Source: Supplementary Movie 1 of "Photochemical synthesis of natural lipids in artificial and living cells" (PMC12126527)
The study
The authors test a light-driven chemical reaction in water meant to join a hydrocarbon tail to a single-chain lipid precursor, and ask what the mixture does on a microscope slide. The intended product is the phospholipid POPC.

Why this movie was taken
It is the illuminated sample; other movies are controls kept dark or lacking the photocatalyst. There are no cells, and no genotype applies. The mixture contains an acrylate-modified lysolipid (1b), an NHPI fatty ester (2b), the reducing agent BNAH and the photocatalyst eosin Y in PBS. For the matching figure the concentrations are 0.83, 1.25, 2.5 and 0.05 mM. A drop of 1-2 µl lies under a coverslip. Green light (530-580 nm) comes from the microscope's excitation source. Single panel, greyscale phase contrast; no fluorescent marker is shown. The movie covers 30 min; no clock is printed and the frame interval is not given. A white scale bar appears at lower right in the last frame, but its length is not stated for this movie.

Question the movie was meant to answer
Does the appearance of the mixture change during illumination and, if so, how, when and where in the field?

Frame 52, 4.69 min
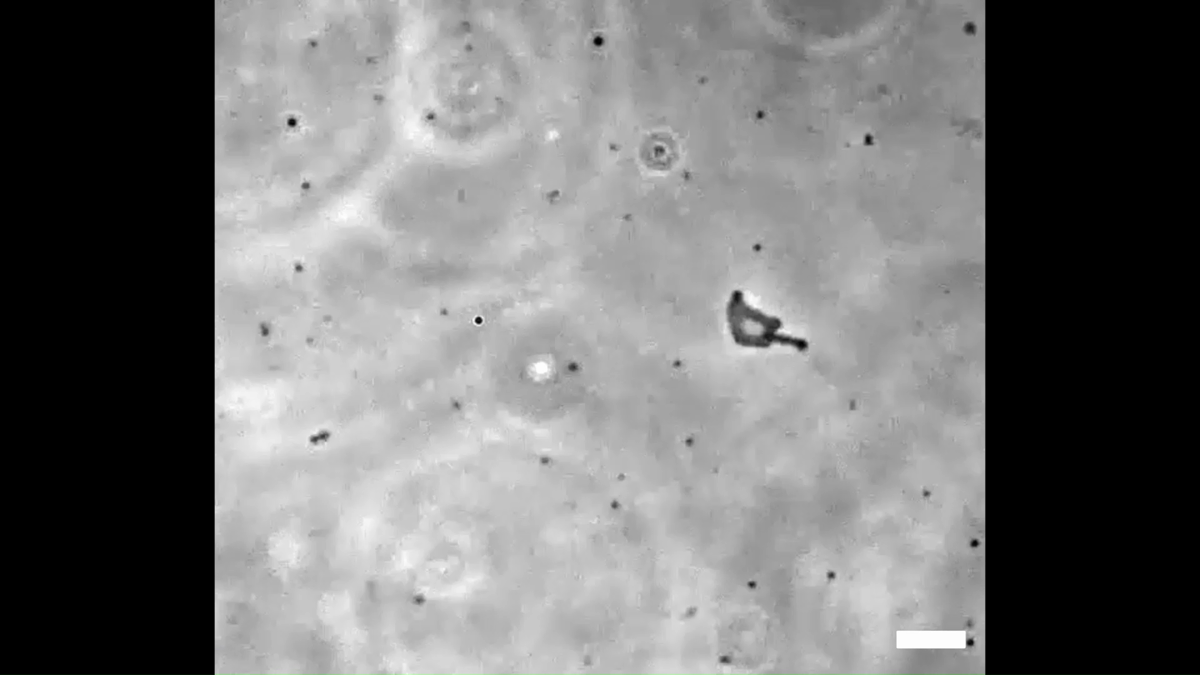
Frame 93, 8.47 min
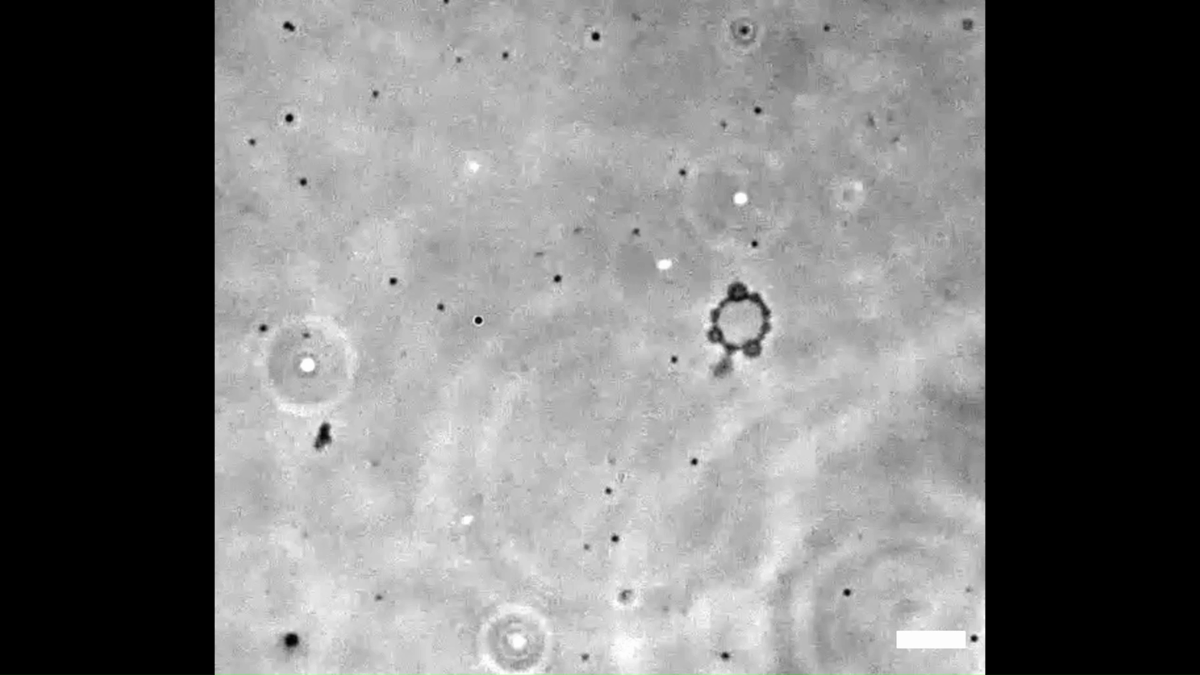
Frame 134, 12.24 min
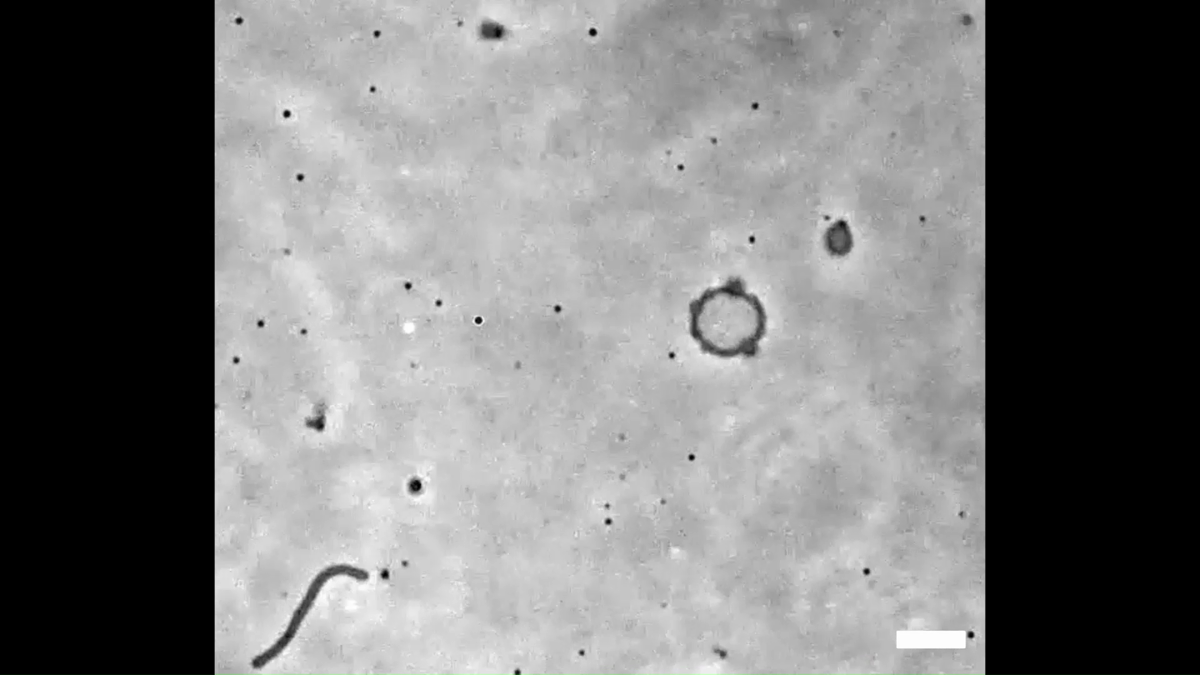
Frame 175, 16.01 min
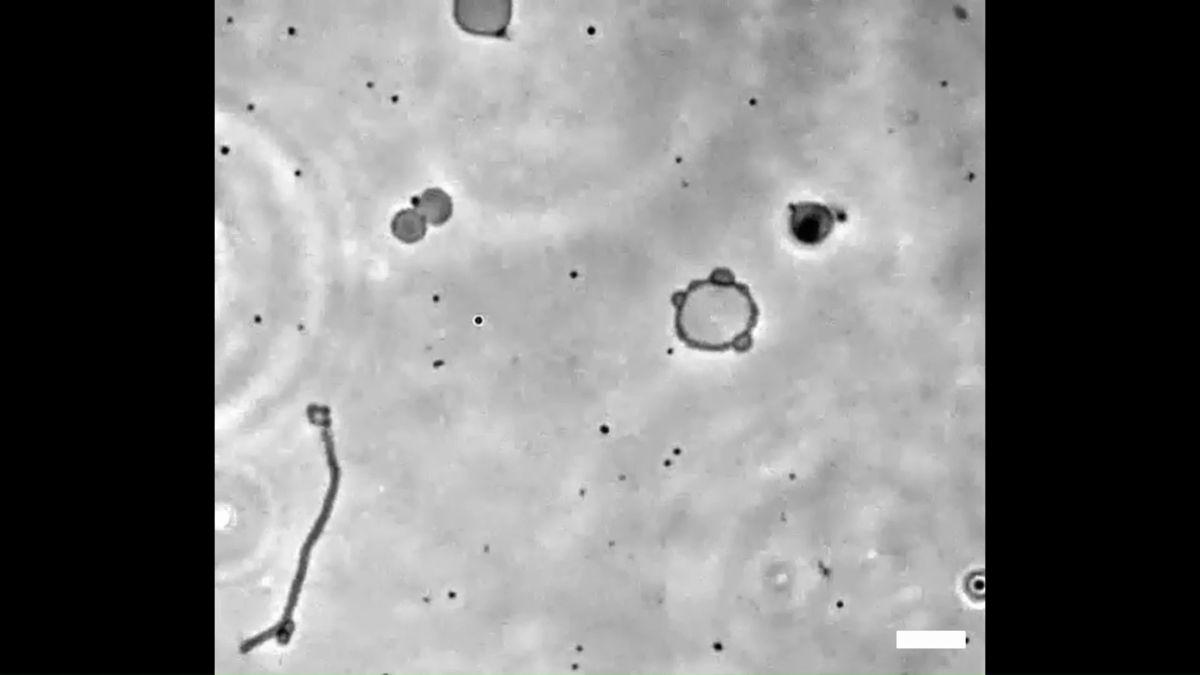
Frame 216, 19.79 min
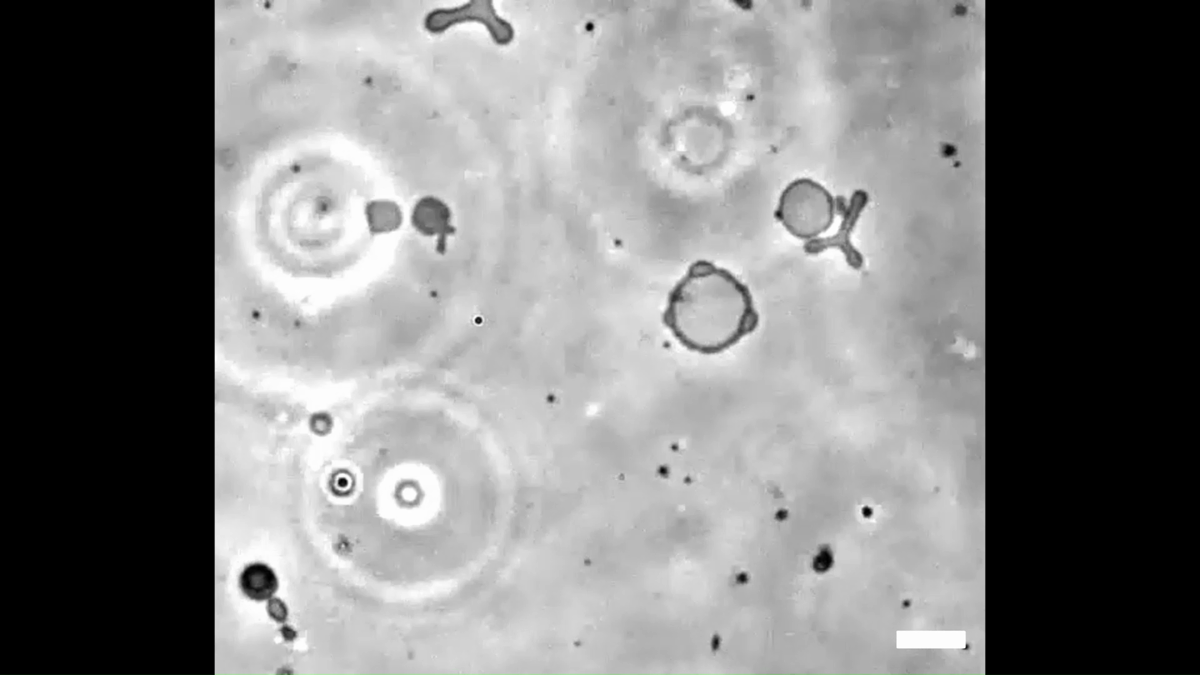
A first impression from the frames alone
The large 'vesicle' may be a pearled torus: a perforated disc whose rim is a closed tube. Seen: an evenly grey disc becomes four-lobed, then gains a pale pocket within about one frame step (4.51-4.60 min). The pocket becomes a lumen that matches the outside buffer. The early wall is a thick grey band with dark inner and outer edges. The rim bulges later have grey interiors like the neighbouring solid-grey discs, and at 30.00 min the wall looks like sausage-like segments separated by thin points. Known: toroidal vesicles are an accepted vesicle shape class. Inference: the grey contents lie inside the rim tube and the central 'lumen' is outside medium. The body would then not be a buffer-filled compartment, and its widening would measure tube lengthening rather than volume growth. A sealed thick-walled vesicle or an open cup remains possible.

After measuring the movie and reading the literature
A growing lipid disc becomes a beaded ring
In one movie, one flat grey lipid vesicle sprouts lobes, suddenly gains a pale centre and widens as a beaded ring, so its centre is probably surrounding fluid rather than the vesicle's own contents, although no test of depth was possible.

What cannot be tested comes first: there is one event, in one vesicle, in one movie, filmed in one focal plane without dye. Whether the hole goes right through, and whether arms truly fused, is not shown. None of the five other movies repeats the event.

What is seen is clear. The first large body is an even grey disc on a tether. It grows four blunt lobes, and one frame later, about 5.5 s, a pale pocket lies off-centre, bounded outside by a thin arm. The body rounds into a ring with grey, double-edged beads, widens for 25 min, and finally looks segmented.

The new centre is unlike this movie's closed vesicles. The body was 57-69 grey levels darker than its surroundings; the lumen is +4.1 +/- 5.8. It is paler than -20 in 35 of 35 sampled ring frames, against 0 of 72 detections of other closed bodies, which come from about nine positions. Grey area stays near 2,100 px while the hole opens. A grey body wrapping round outside fluid explains this better than a vesicle interior clearing by swelling. Radius then grows 2.6-fold while wall width, where measurable, stays 6-10 px, as expected if a tube lengthens.

Some measurements cut the other way. Phase halo just outside the ring is +19 to +39, so a small hole would be brightened, and a thin membrane cap is allowed. Closed vesicles pale with size, and none here is as large as the late ring. Two wall edges are resolved at a minority of angles. A display change prevents a mass balance.

I infer that two arms of a starfish-shaped vesicle closed round a bay. Torus: 0.55. Cup or stomatocyte: 0.28. Thick-walled ordinary vesicle: 0.13. On the first two, 0.83 together, this body's pale centre comes from outside medium and should not be counted as encapsulated volume. I do not extend this to other vesicles; the pale pockets in Movies 2, 3 and 6, one each, are look-alikes only.

The paper describes tubulation, budding and division. Its figures appear to use other objects from this movie, and none that I opened points out the ring. The nearest paper opened is a model with both starfish and torus as steady shapes; synthesis-driven vesicle growth elsewhere reports buds. What is left as new is one live sequence from disc to ring during lipid synthesis. A confocal stack with an outside impermeant dye would decide it.

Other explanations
1) Cup or closed stomatocyte (outside medium folded in beneath or above a thin membrane), 0.28. For: also fast; a thin cap is invisible; after allowing for halo the lumen is somewhat darker than outside. Against: a cap as thick as the wall (6-10 px) should be grey; the pocket starts off-centre between arms. It shares the conclusion that the pale centre is not vesicle contents.
2) Ordinary vesicle with a thick or multilamellar wall and adhering buds, 0.13. For: large closed vesicles look paler, and no closed body as large as the late ring was available. Against: a switch from about -60 to background in one frame at unchanged grey area; 0 of 72 detections of others so pale.
3) Several vesicles in ring contact, or a curled filament whose ends only touch, 0.03. For: late segmentation; Movie 2 cluster. Against: it starts as one disc.
4) Focus, display or compression artefact, below 0.01. For: a gain change at frames 49-51. Against: persists over 270 frames, no repeated frames.

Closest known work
Nearest opened: PMC13108887, a phase-field model in which torus (v = 0.8, reduced area difference 1.4) and three-, four- and six-armed starfish are steady states. Same: both shapes arise in one framework. Differs: simulation, no lipid synthesis, no arm-closure event in the passages read. Left as new: one live disc-to-lobes-to-ring sequence during lipid synthesis.
PMC6336860 (opened): giant vesicles bud and divide by in situ phospholipid synthesis; buds and pears, no ring vesicle in the passages returned.
PMC4503622 (opened): stomatocyte, oblate and prolate shapes on lipid insertion; no torus hit.
PMC10328399 (abstract only): nematic drop becomes a torus; different material.
PMC6336818 (abstract only): de novo phospholipid membranes.
From memory, not tested: toroidal and starfish phospholipid vesicles were reported in the 1990s.

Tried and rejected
Integrated darkness as a mass test: display gain changes and the dust reference nearly clips. Late lumen brightness as proof of a hole: large closed vesicles pale too. Specks at the lumen edge at frames 216 and 326 as proof of access: they could pass above or below. Halo control: it came out partly against, since halo could lift the small lumen by tens of grey levels. Perforation at the disc centre: less likely, since the pocket is off-centre. No torus formed during lipid synthesis found in eight searches; the index holds open papers only.

